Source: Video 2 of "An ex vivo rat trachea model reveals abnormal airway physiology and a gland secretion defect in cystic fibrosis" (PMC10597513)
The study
The authors cut open tracheae from wild-type and CFTR−/− Sprague-Dawley rats (at least 6 months old), pin them on a gelatin sponge in culture medium, and examine airway surface liquid, cilia, mucus transport and glands over time and after drugs.

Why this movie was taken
It belongs to a series in which the same explanted trachea was imaged repeatedly (days 5, 9, 14 and 21); this is day 9 after explanting. Wild-type and CFTR−/− tracheae were both used in the series; the genotype of this one is not stated, and no drug treatment is mentioned. It is a single-panel, label-free micro-optical coherence tomography (µOCT) cross-section through the airway wall; grey level is reflected light, bright meaning more reflective. No dyes are used. The method acquires 40 frames per second, 512 lines per frame; playback timing is not stated, and no clock or scale bar is printed.

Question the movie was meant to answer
What is the state of the epithelium and underlying tissue layers at this time in culture, and is there ciliary motion at the surface, and where?

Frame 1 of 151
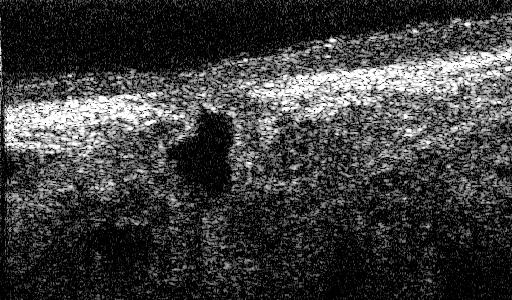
The airway wall of a rat trachea, nine days after explanting, still keeps its layered organization here. Facing the dark lumen is a continuous, moderately reflective band, most likely the epithelium; beneath it a strongly scattering band fits the collagen- and elastin-rich lamina propria, grading into dimmer submucosa as light is lost with depth. In a working airway, ciliated cells beat in a thin periciliary liquid and carry mucus toward the larynx, while secretory cells and submucosal glands supply mucus and fluid. CFTR passes chloride and bicarbonate, which hydrates this layer, so its loss can leave mucus thick and slow to clear; this explant's genotype is not given.

Under the epithelium sits an irregular, sharply bounded cavity that scatters almost no light, so it probably holds clear fluid. The bright matrix is interrupted just above it, as expected where a gland or its duct crosses the lamina propria. Moderately reflective material fills this gap up to the lumen; one still image cannot tell a solid roof from a duct filled with cilia or secretion, and a dilated vessel or a tissue gap remains possible.

The epithelium shows no obvious denudation, and no separate mucus layer is distinguishable. A single frame cannot reveal beating; the coming frames test whether the surface flickers locally, as active cilia would make it do.

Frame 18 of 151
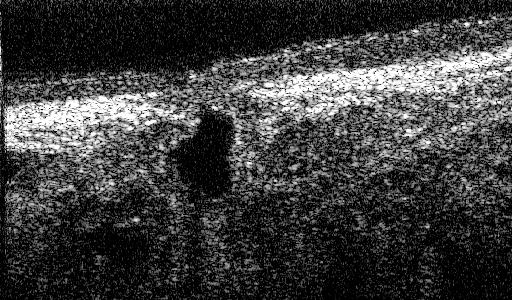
The cavity's lining and the material between it and the lumen are moving fast, while the airway wall around them holds still. From each frame to the next, a narrow oblique strip running from the cavity's roof up to a shallow dip in the epithelium renews most of its pattern, as do the roof and the shoulder of tissue above the side lobe. Tissue of equal brightness nearby keeps its pattern, so neither drift nor noise explains this. The strip fits a gland duct filled with beating cilia and cut along its length; in other airways, submucosal gland ducts are lined by multiciliated cells [PMC3968161]. What looks like a roof is then probably the duct's ciliated throat.

Roof and strip alternate nearly every other frame, about 18 to 20 cycles per second if each frame is one acquisition at 40 per second. That is the limit of this sampling, so the true rate could be somewhat higher. The cavity keeps its size, so there is no sign of it emptying or filling.

Beyond the dip, on the side-lobe side, a small reflective fleck can be followed just above the epithelium from about frame 9. It is probably a bit of mucus or debris in the surface liquid and has barely moved yet.

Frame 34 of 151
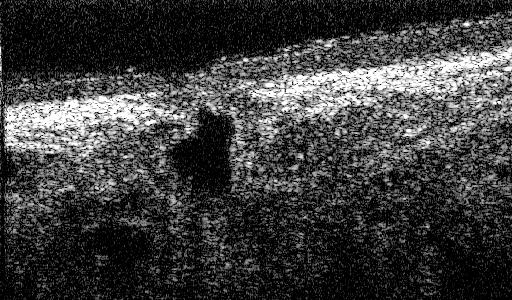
The suspected gland keeps its rapid motion, and it now looks like regular ciliary beating rather than random flicker. Its roof reflector flashes on and off, bright for instance at 26, 31 and 33 and weaker at 28 and 32, and the roof and duct strip tend to repeat every second frame, near 20 per second at 40 frames per second. Scatterers in the neighbouring lamina propria do not share this alternation, so it is not a scanning effect. The side lobe's shoulder shifts out and back just as quickly, without a lasting change in the cavity.

Along the epithelium, a separate patch well beyond the cavity's straight wall brightens and dims at about 13 per second. The surface therefore has its own beating cells, slower than those in the gland.

The reflective fleck above the epithelium is now clearly drifting away from the duct's opening, always in the same direction. Something is being carried along the surface, though slowly, and one fleck does not show a moving mucus layer.

Deeper in the submucosa, a dim patch with a variable reflective upper edge keeps its position. It may be another glandular space or a vessel; its edge changes fast but without a readable rhythm.

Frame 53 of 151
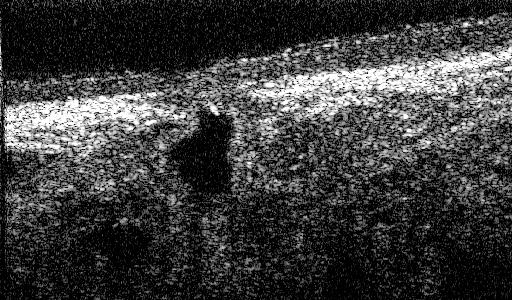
The gland's cilia keep beating, and the cavity's roof shows it most plainly: a short oblique reflector is intensely bright at 49, 51 and 53 and thinner or broken at 50 and 52. That is alternation on every other frame, about 20 per second at 40 frames per second and at the limit of the sampling. The compact reflector in the neighbouring lamina propria barely changes, so whole-explant drift does not explain it. A ciliary tuft at the duct's throat, sweeping in and out of the plane, fits better than a strand of secretion, which need not keep time. The cavity's straight wall flickers nearly as fast, so the beating is not confined to the roof.

Reflective points in the dimmer tissue beside the cavity also vary from frame to frame, but with no rhythm, so they need another explanation: moving granules or contents in gland cells would do, as would particles in a small fluid space.

The epithelial surface beats more slowly, near 13 per second in separate patches on both sides of the gland and near 10 just above the cavity, where the reading is still weak. The fleck above the epithelium keeps drifting away from the duct's opening, so cilia are probably moving the liquid there, slowly. The cavity neither shrinks nor visibly discharges.

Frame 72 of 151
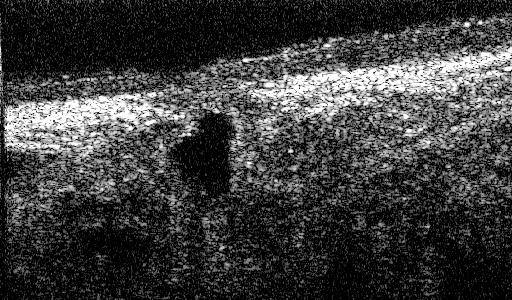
The wall stays stable, and the motion at the cavity's roof is repetitive: the oblique reflector fades, returns at nearly the same place and tilt, then fades again, leaving only a small point at 72. The brightening at 53 was therefore one phase of a fast cycle, not a build-up. A structure anchored at the duct's throat, most likely a ciliary tuft, explains this better than secretion passing by. Roof, duct strip and straight wall all alternate close to every second frame, about 19 to 20 per second at 40 frames per second, while the side lobe's lower wall repeats about every two and a half frames, near 16 to 17. Different stretches of the lining thus probably carry cilia beating at slightly different rates. The cavity keeps its size, so it shows no discharge.

The epithelium above the cavity repeats about every four frames, near 9 to 10 per second, and two patches farther along, one on each side of the gland, near 13. The short reflective segments that come and go there are probably cilia catching the light.

The fleck keeps drifting away from the duct's opening, just above the epithelium. A compact bright point also appears among the dim cells beside the cavity, consistent with moving cell contents.

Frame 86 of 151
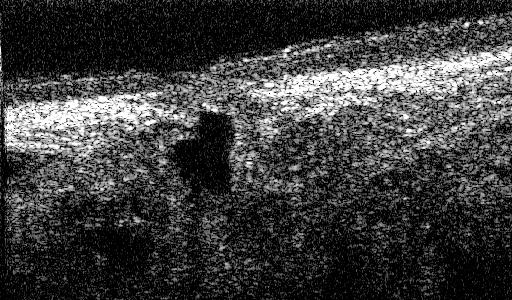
The wall shows no net change, and the gland's lining keeps beating. At the cavity's roof, the reflector lights up again and again, at 75, 76, 78, 83 and 85, sometimes as an oblique bar, sometimes as a compact pair of points, as at 86. A beating ciliary tuft seen at different moments of its stroke would give these forms. The side lobe's margin also moves in and out, ending blunter, with no sustained change in cavity size.

The fleck above the epithelium reaches the end of its track and is lost near frame 80, having left the plane or sunk among the cilia. It has moved about a quarter of the cavity's width in roughly 65 frames, away from the duct's opening. If the scan has the usual 0.5 mm width and 40 frames per second, that is about 9 µm per second, far slower than the roughly 89 µm per second measured for mucus in fresh pig trachea [PMC3553101]. It shows slow surface flow at one spot, not effective clearance.

In the dim tissue next to the cavity, reflective points gather around a small dark centre, rearrange, then fade while the matrix nearby holds still. They keep no rhythm, so cilia are unlikely; an acinus with moving contents is possible.

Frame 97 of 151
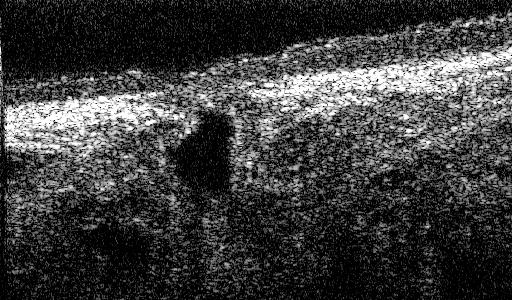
The epithelium and the gland's lining both keep repeating cycles, but at different speeds. The shoulder of tissue between the cavity's roof and its side lobe is stepped, withdraws into a slope and juts out again within a few frames; over the movie so far it repeats about every two and a half frames, near 16 per second at 40 frames per second. The roof reflector regains its oblique tilt at 92 and again at 94, weaker at 93, in keeping with the every-other-frame beat of the duct's throat, near 19 to 20 per second. The opposite, straight wall of the cavity is not still: it flickers at about 19 per second too, while the collagen-rich matrix keeps its pattern.

Along the epithelium above the cavity, bright surface points present at the start are back at nearly the same places about nine frames later. That is probably two beats rather than one, because this surface has so far cycled at about 9 to 10 per second.

The faster rate in the gland could reflect a different load on its cilia, though beating this close to the sampling limit may be misread. The cavity keeps its size, and no further material is seen travelling along the surface.

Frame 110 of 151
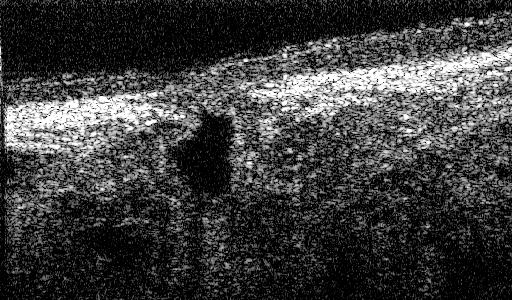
The epithelium above the cavity shows the back-and-forth motion expected of beating cilia. Its surface steps up with a bright rim in frames 99, 103 and 108, and lies as a smoother, thinner line in 101, 106 and 110, while the matrix beneath stays put. At 40 frames per second this alternation is roughly 9 to 10 per second, the same rate the surface has kept so far. That is close to the 10.6 per second reported for pig trachea imaged the same way [PMC3553101].

The roof reflector keeps a faster time of its own. It is bright and oblique in 99 and 103, faint in 101 and 104, a bright compact pair at 105 and nearly gone at 110, so frames picked a few apart catch arbitrary phases of a beat near 19 per second. It does not follow the surface because the duct's cilia and the surface cilia beat independently.

Beside the cavity, reflective points again surround a small dark centre, perhaps an acinus. The cavity keeps its size, so no discharge is seen, and no clear mucus layer moves over the epithelium.

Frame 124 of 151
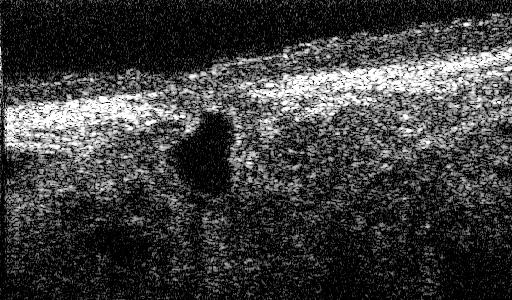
The epithelium above the cavity keeps beating. Its edge is stepped at 112 and 117, nearly flush at 119 with reflective points along the rim, topped by a short reflector at 122, and back to a thin line by 124. Single frames do not fall neatly into two states, because neighbouring cilia need not beat in phase, but taken over all frames so far this stretch of surface still cycles at about 9 to 10 per second at 40 frames per second.

The gland's lining beats faster and in its own time. The roof reflector is bright and oblique at 111, again visible at 113 and 117, and weak at 112 and 120, at the same site as before, so the ciliary tuft or tethered strand at the duct's throat is still there. The shoulder, stepped at 112 and sloping at 119 and 124, repeats near 16 per second. The collagen-rich matrix and the reflector beside the cavity stay put.

Beside the cavity, the probable acinus lights up again at 119 and fades without keeping a rhythm. The cavity keeps its size, and nothing is seen travelling along the surface.

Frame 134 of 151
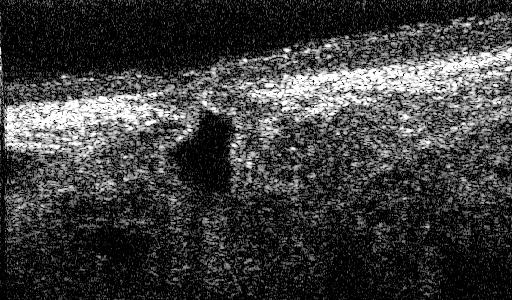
The epithelium and the gland cavity keep beating, each at its own pace, so no shared rhythm is to be expected. The surface above the cavity is a thin line at 124, rougher and beaded at 127 to 129, then thin again from 131 to 134. Ten frames are too few to read a rate on their own, but nothing here contradicts the 9 to 10 per second seen over the longer record. The cavity's shoulder changes faster: sloping at 124, stepped at 126, softer at 127, sloping at 131, a sharp ledge at 132, and sloping again at 134, as expected from cilia repeating about every two and a half frames.

The oblique roof reflector returns clearly at 134, at its usual site in the duct's throat, which supports a fixed ciliary tuft there. Beside the cavity, a tight pair of reflective points flares at 131 and is gone by 132, too brief to count as secretion. The collagen-rich matrix stays put, the cavity keeps its size, and no mucus is carried along the epithelium.

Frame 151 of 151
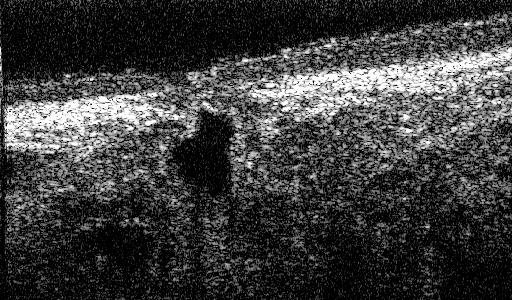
The airway wall ends as it began, with an intact epithelium over stable matrix and cilia beating at the surface and around the gland cavity. The roof reflector is thin at 137, very bright at 139, still bright at 141 and 142, weaker at 143 and 144, then oblique again from 145 to 151. Its return to one site, with a beat near 19 per second at 40 frames per second, favours a ciliary tuft in the duct's throat over passing secretion; a strand tethered to beating cilia would also fit. The shoulder and lower side wall repeat near 16 to 17 per second and the straight wall near 19, so cilia seem to line much of the cavity as well as the duct.

Above the cavity, a small reflector rises from the epithelial edge at 145 and is gone by 148, as cilia crossing the plane would produce. This surface beats at about 9 to 10 per second and other patches at 6 to 13, with stretches of surface between them showing no clear rhythm. No mucus layer is seen moving.

If playback matches acquisition, the movie spans under four seconds, so the cavity's constant size says little about slower gland secretion.

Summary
In a working trachea, ciliated cells beat in a thin liquid layer and move mucus from goblet cells and glands toward the larynx; CFTR helps hydrate that layer. Here, nine days after explanting, the wall keeps a continuous epithelium over a strongly scattering, probably collagen-rich lamina propria and a dimmer submucosa. An echo-poor cavity, probably a fluid-filled gland space, lies where the bright matrix is interrupted, and a narrow, fast-moving strip joins its roof to a shallow dip in the epithelium, as a ciliated duct would.

From frame 1 to 151 (under 4 s if playback matches acquisition) this architecture did not change and the cavity kept its size. The cavity's lining, the duct strip and patches of the epithelial surface changed from frame to frame throughout, while tissue of equal brightness held still, so neither drift nor noise explains it. Many of these sites repeat regularly, as beating cilia do. A small fleck just above the epithelium drifted away from the duct's opening from about frame 9 to 80, by about a quarter of the cavity's width. No mucus layer, gland emptying or lasting deformation appeared.

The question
The movie answers most of it. The epithelium is continuous in this plane and the layers beneath stay distinct. Ciliary motion is present, since its rhythm is regular, local and absent from the matrix. At 40 frames per second the epithelium above the cavity beats at about 9 to 10 per second, other surface patches at about 6 to 13, with stretches between showing no clear rhythm. The duct and cavity roof beat near 19, the straight wall near 19, and the shoulder and lower side wall near 16 to 17. The gland rates lie close to the sampling limit of 20 and could be misread from somewhat faster beating; all rates scale with the true frame rate. Beating cells also mean this epithelium is alive and still differentiated.

Effective clearance is not shown: one fleck moved at about 9 µm per second if the scan is the usual 0.5 mm wide, against about 89 in fresh pig trachea [PMC3553101]. The genotype cannot be inferred, because beat frequency did not differ between wild-type and CFTR−/− rat tracheae [PMC3946746].

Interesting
1. The cavity appears to be joined to the lumen by a duct that cilia fill so fully that single frames show only a solid-looking roof. Ciliated ducts are typical of submucosal glands, whereas the gland-like cysts that bud from the surface in ageing mice lack them [PMC3968161], which favours a true gland; but much of the cavity wall seems to beat too, which a ciliated cyst would also do. Confidence in the motion is high, in the identity moderate. Serial sections stained for acetylated tubulin, MUC5B and smooth muscle actin, registered to the µOCT plane, would decide.

2. Gland cilia seem to beat faster than surface cilia a few cell widths away. This might mean different load or fluid around them, but confidence in the exact rates is limited by sampling. Imaging a smaller field at 100 frames per second or more, then cooling the tissue, would test it.

3. Reflective points beside the cavity gather around a small dark centre and fade (86, 110, 119, 131), changing fast but without rhythm. This may be an acinus with moving granules or contents; confidence is low. Histology would establish the structure, and longer imaging with carbachol, then atropine, would test whether its activity follows secretion.

